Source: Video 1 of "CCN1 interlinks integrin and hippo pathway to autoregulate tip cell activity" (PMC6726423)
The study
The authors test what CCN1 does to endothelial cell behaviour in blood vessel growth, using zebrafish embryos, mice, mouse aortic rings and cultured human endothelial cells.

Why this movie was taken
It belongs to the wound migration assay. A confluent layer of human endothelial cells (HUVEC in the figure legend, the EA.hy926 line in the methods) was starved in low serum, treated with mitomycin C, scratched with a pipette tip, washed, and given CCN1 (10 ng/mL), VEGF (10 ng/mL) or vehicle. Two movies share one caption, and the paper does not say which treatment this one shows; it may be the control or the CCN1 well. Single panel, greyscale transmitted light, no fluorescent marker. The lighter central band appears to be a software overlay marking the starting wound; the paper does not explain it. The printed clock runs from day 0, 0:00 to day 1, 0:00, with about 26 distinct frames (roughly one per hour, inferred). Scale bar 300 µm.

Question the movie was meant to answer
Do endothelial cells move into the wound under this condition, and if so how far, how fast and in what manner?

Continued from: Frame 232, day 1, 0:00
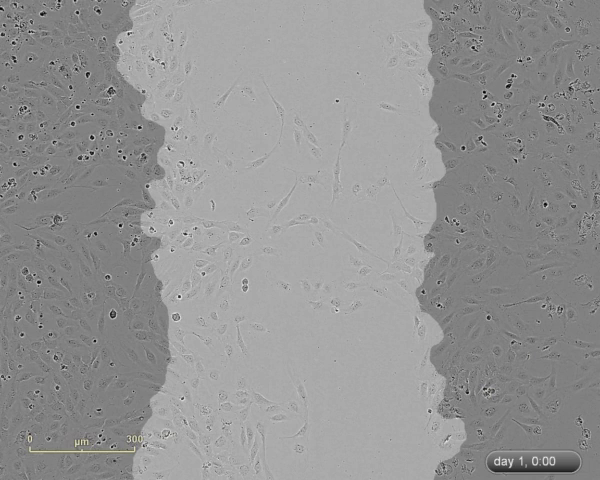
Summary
Endothelial cells freed on one side turn the torn edge into a motile front. From other work, Rac-driven lamellipodia, integrin adhesions and actomyosin-driven rear release probably power this; the movie shows only the resulting shapes and movements. At 0:00 the cells border a gap of roughly 700–900 µm. By 3:00 they push lamellae past the wound line, and by 6:00 whole cell bodies of the denser sheet follow. The thinner sheet joins locally from about 7:00–8:00, and its middle group is the fastest front at 9:00–11:00. That group then makes almost no net advance from about 12:00 to 18:00, while the denser sheet's small pioneer groups alternate between stretching and compacting and take the lead. Some of the thinner sheet's upper-margin cells retreat at 16:00, but flat cells enter its bare lower bay from about 15:00–17:00 and stay. The first contact across the gap forms at 18:00 and gains cell bodies by 21:00. The thinner sheet's middle group moves again from 19:00, and a second contact forms by 24:00 as the first loosens. Links repeatedly break and re-form, so the fronts meet through sparse, changeable contacts, and wide areas above and below stay open.

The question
Yes, the cells enter the wound, but unevenly. Both fronts stand roughly 100–160 µm out in their most advanced places at 9:00. At 16:00 the denser sheet's foremost cells lie about 350–380 µm out, against roughly 190 µm for the thinner sheet. At 20:00 the denser sheet's farthest pioneers are about 500 µm out, averaging roughly 25 µm/h with bursts of 70–75 µm/h; the thinner sheet's tip gains about 30 µm/h after 19:00. Movement is loosely collective, led by individual cells, strands and small groups. At 24:00 the middle is bridged but closure is partial, with roughly 40% of the original gap occupied. The movie answers how far, how fast and in what manner clearly for this well. It cannot test CCN1 alone, because the treatment is unknown. The companion movie under the same caption fills further, roughly 65% by the same estimate, with cells spread across nearly the whole width. A CCN1 effect could produce that, but neither well is labelled, and the companion starts with a narrower gap (about 700 against 800 µm on average) and two unbroken sheets, so one pair of wells cannot separate treatment from starting condition.

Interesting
1. The thinner sheet also repopulates its sparse rear: that debris-strewn area holds many spread cells by 24:00. Motile cells may be splitting between two free spaces, slowing closure. The repopulation is clear, its effect on closure is a guess. Track labelled nuclei in wounds with intact or cleared rear regions.

2. Pioneers repeatedly turn along the wound, as in the roughly 280 µm end-to-end pair at 24:00, and followers use similar paths. Cells may guide each other through contacts or deposited matrix. The alignment is clear, the cause uncertain. Image VE-cadherin and matrix live, then block junctions or remove leaders by laser.

3. Rounded, refractile bodies roughly double in the denser sheet, mostly after 16:00, and they also become more numerous in the companion well, so the rise is not special to this one. They seem to be of two kinds. Many single bodies stay rounded for hours and are probably dying or detached. A few doublets, as at 12:00 and 13:00, last only one frame among flat cells, which fits division despite mitomycin C. I am confident of the rise and fairly confident of some divisions, but hourly frames cannot prove them or show how much they add to closure. Combine a live caspase-3/7 reporter with a histone marker, film every few minutes, and stain for EdU.

